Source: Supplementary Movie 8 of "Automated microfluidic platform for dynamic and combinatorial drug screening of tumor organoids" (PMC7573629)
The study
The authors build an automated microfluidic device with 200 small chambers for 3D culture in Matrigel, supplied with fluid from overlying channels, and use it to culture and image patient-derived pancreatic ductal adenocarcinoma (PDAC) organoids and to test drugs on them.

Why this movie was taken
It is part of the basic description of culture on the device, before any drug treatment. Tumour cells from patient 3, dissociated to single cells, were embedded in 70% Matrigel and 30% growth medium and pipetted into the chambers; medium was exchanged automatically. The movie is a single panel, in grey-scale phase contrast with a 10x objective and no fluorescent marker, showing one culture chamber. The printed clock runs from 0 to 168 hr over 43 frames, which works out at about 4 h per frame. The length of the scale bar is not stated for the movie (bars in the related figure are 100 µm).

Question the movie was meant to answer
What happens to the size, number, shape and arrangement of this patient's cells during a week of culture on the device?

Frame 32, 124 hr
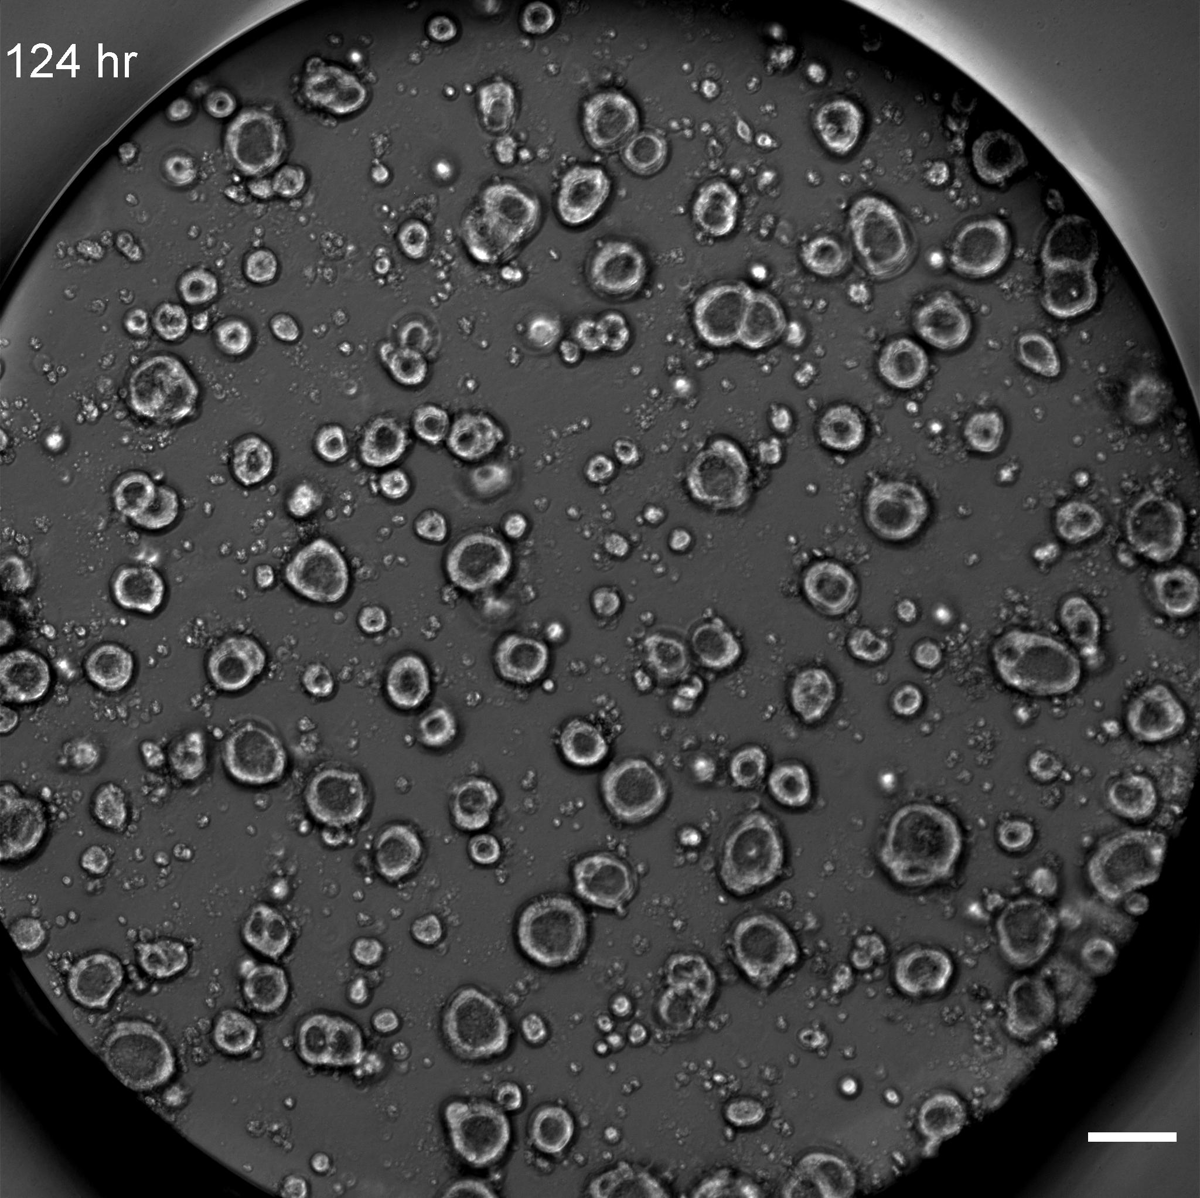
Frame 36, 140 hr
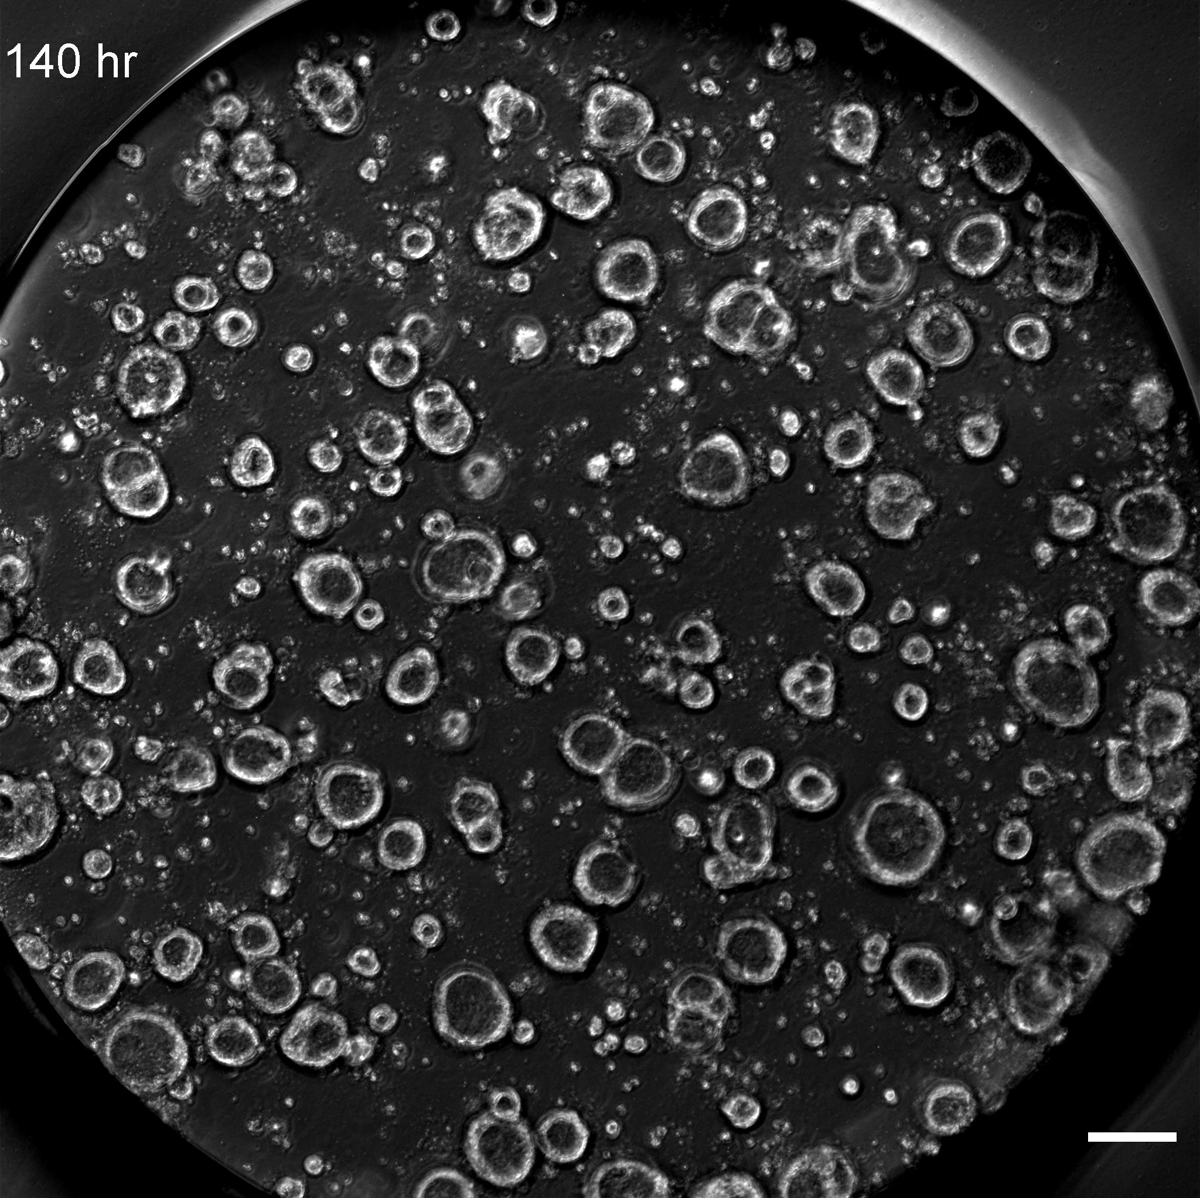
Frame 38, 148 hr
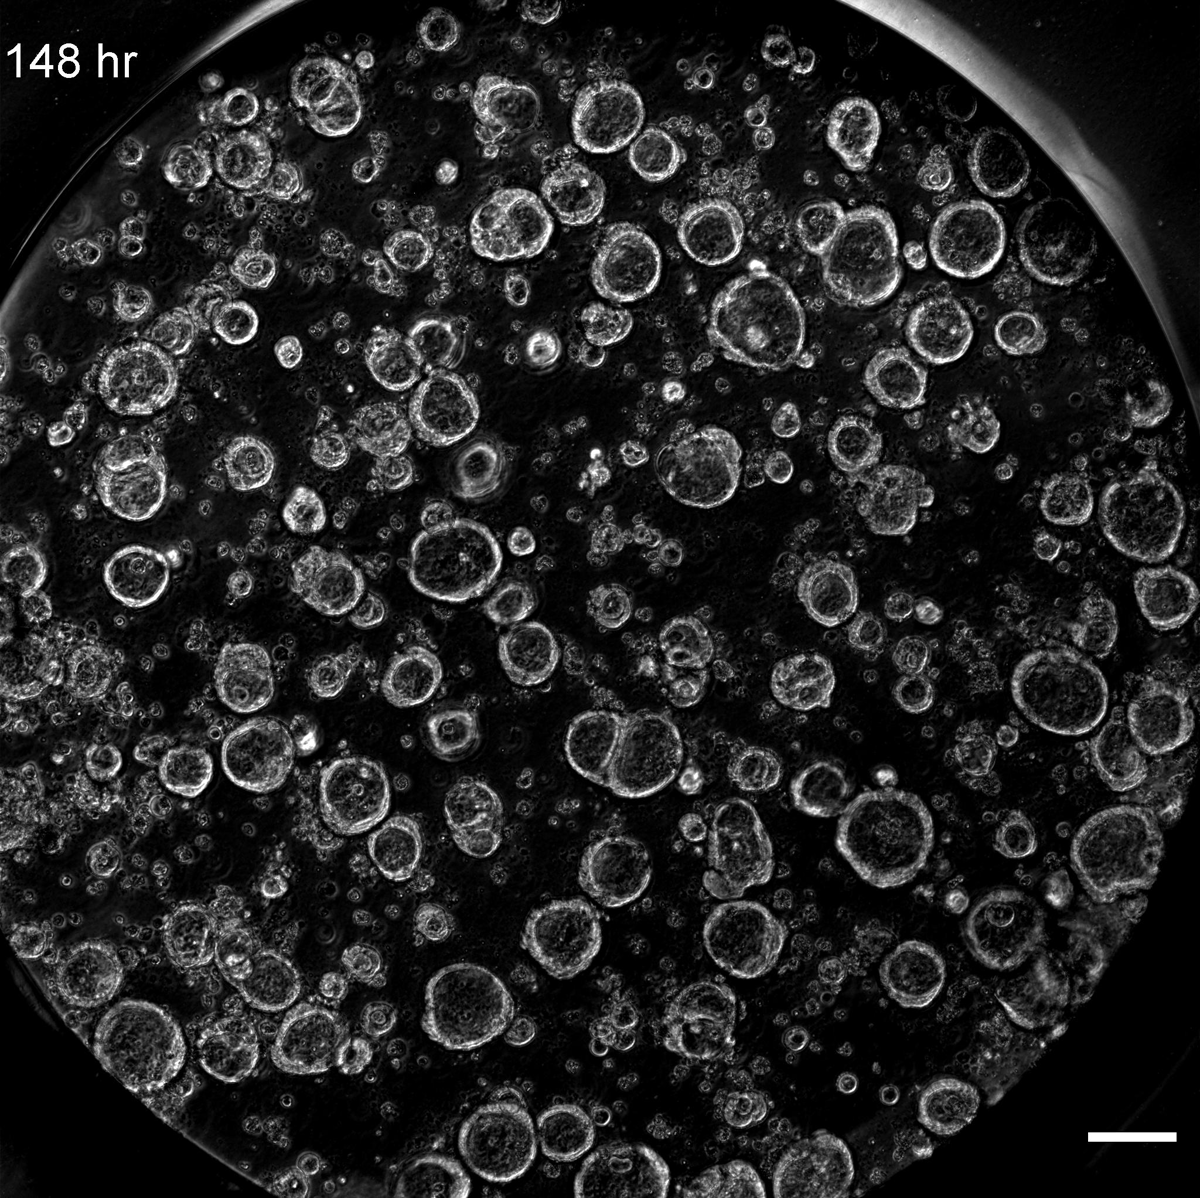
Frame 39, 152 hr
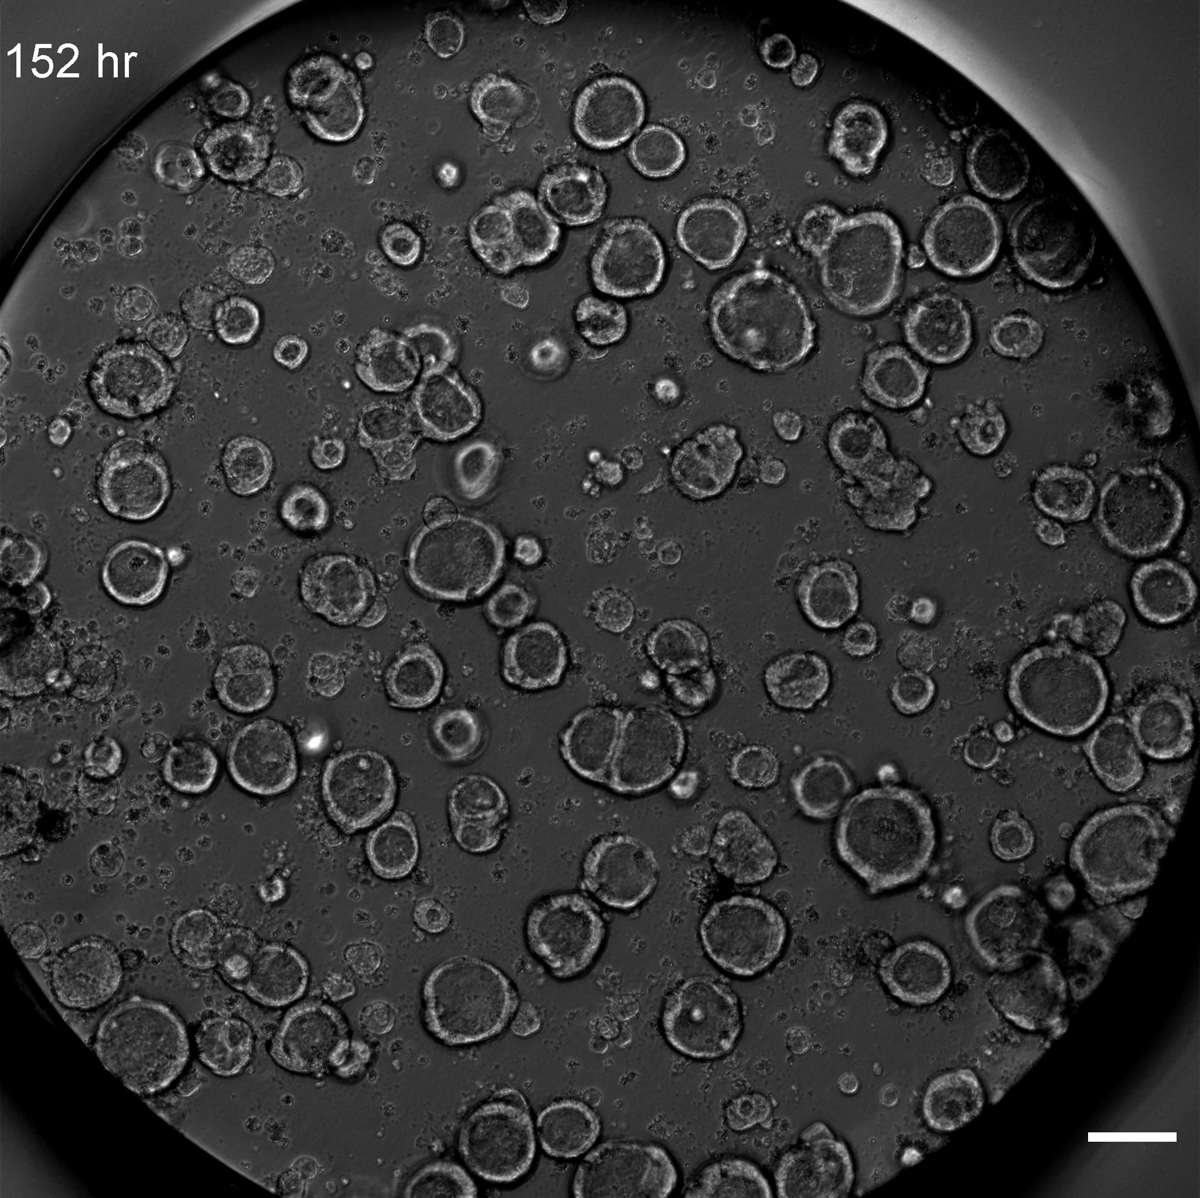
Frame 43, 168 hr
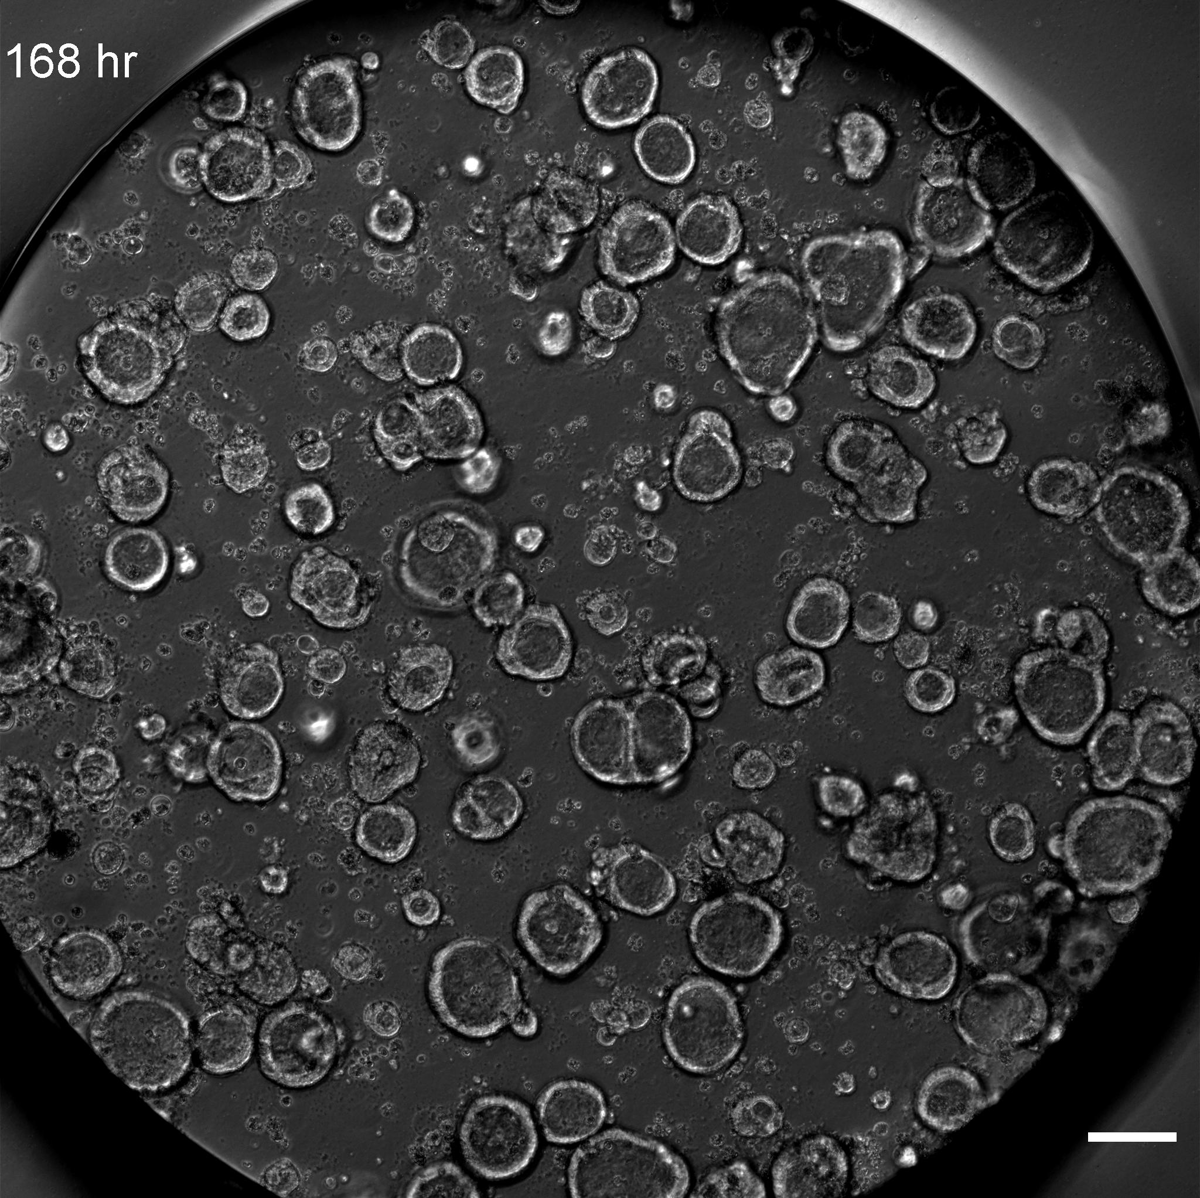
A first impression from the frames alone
Several fused organoids lose their open form soon after their internal wall clears. Seen in frames: the twin-centred body shows one interior by 124 hr and is filled and notched by 140 hr. The left-hand capsule is reduced to a thin cap by 148-152 hr and is a granular oval at 156-160 hr. The large lower-right organoid loses its partition by 140 hr, then darkens and becomes ragged by 168 hr. The upper-right twin opens at 148 hr and stays smooth, so the sequence is not universal. Inference: removing a partition may open junctions or leave a surplus of wall cells, making the shell leaky or unstable. Larger size or age could give the same sequence without a causal link. The notes treat partition clearing and collapse as separate events.

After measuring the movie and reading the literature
Merged organoids show no clear excess of collapse
Three of 16 merged hollow pancreatic tumour organoids later lost their open interior, but unmerged neighbours did so too and the numbers cannot show that merging was the cause.

The claim needs two things: merged organoids must collapse more often or sooner than unmerged ones, and the opening of the inner wall must be the cause. The second cannot be tested here, because there is no luminal dye, junction label or death marker. The first could be counted, and gives no clear support.

All three named bodies lose their open form. The twin-centred one fills about 8 h after its chambers become one; the left capsule turns granular about 4 h after becoming a single ring. The lower-right organoid loses its partition by 128 h but stays a smooth shell for about 36 h before darkening and shrinking at 164-168 h. So 'soon' fits two of three. The upper-right twin opens at 144-148 h and stays smooth. Field focus changes at 140-148 h and is steady at 152-164 h; only one plane is shown.

Among 42 tracked histories, 3 of 16 organoids with a cleared partition collapsed, against 12 of 26 without a visible merger (p = 0.10). I had scored these knowing the history, so I re-scored shuffled, rotated late crops before unmasking them. Strict calls gave 2 of 16 against 7 of 26 (p = 0.44); adding doubtful ones gave 3 of 16 against 11 of 26. The capsule counted only as doubtful. Some shells I first called collapsed, all single, still show an interior.

The result depends on these choices. The hourly ratio, merged to single, is 0.52 in the first scoring and 0.98 with strict single collapses. Giving every doubtful history to the claim raises it to 2.19 (p = 0.14), with five collapses within 12 h of clearance where 1.08 would be expected. That extreme includes two shells whose late merger is uncertain, but it means that a short-lived effect cannot be excluded.

Outside this chamber the order was seen once: a patient 1 shell deflates within hours of absorbing a small neighbour. Other patient 1 shells, and one in patient 2, deflate without partition clearance in view.

The text, Methods and figures examined, including Fig. 2 and Supplementary Fig. 4, do not report the sequence. The nearest paper opened, PMC7903752, describes frequent fusion and, separately, sudden collapse and re-expansion in related organoids.

The most economical reading is two known events that sometimes coincide, with late degeneration contributing. This applies to the 42 scored histories in one chamber, and the mechanism is inferred.

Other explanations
1. Partition opening makes the shell leaky or unstable: about 15%. For: two intervals of 4-8 h, one patient 1 shell, and the favourable-case counts. Against: 13 of 16 not collapsed at the end; third named body stays open 36 h; no excess in the main or masked counts.
2. Focal plane or projection overlap as main cause of the apparent sequence: about 8%. For: focus shift at 140-148 h; at 124 h one capsule ring overlaps the other; bodies near x 1080, y 520 and x 400, y 855 fill and reopen. Against: persistent notching or shrinkage at steady sharpness from 152 h.
3. Late degeneration of the culture (crowding, nutrients) as main cause: about 7%. For: granular bodies and debris increase late in both groups. Against: many neighbours keep growing. Untestable without a death marker. Feeding was every 38 h before treatment; exchange times are not marked, so a link to feeding is untested.

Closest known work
PMC7903752 (2021; passages opened), nearest: mouse pancreas and human cholangiocarcinoma organoids. Same: frequent fusion with an opening joining both lumens; inflation then sudden collapse and re-expansion; degeneration in extended culture. Differs: passages read do not relate collapse to fusion; not human PDAC. Left as new: only the small, inconclusive comparison of collapse after merger.
PMC12238380 (2025; passages opened): pressure-driven lumen fusion in pancreatic and MDCK spheres toward a single steady lumen; lumens within one sphere; forced inflation collapsed epiblasts.
PMC11269295 (2024; passages opened): murine PDAC organoids in collagen, microlumens swell and fuse; the drugs tested did not collapse existing lumens.
PMC12807866 (search abstract only): permeability lowers lumen pressure; not opened.

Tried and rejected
Whole-field defocus for all collapses: rejected at 152-164 h, kept as a risk at 140-148 h. Stage drift: shifts of at most about 4 px. Automatic ring fit as sole evidence: rejected (AUC 0.76, failed radii). My first sensitivity test (ratio 1.12) was not the limit, since it kept doubtful single collapses; the stricter one gives 2.19. Automated area of a patient 1 organoid caught debris and showed only a 13% dip at 138 h, less than the visible change; not used. Tracking lost the shell at x 340, y 800 after 148 h; re-centred by hand. Bodies with a retained partition, such as the one near x 500, y 220 that degrades at 160-168 h, and overlapping bodies were left out of the 42, which is a selection risk.

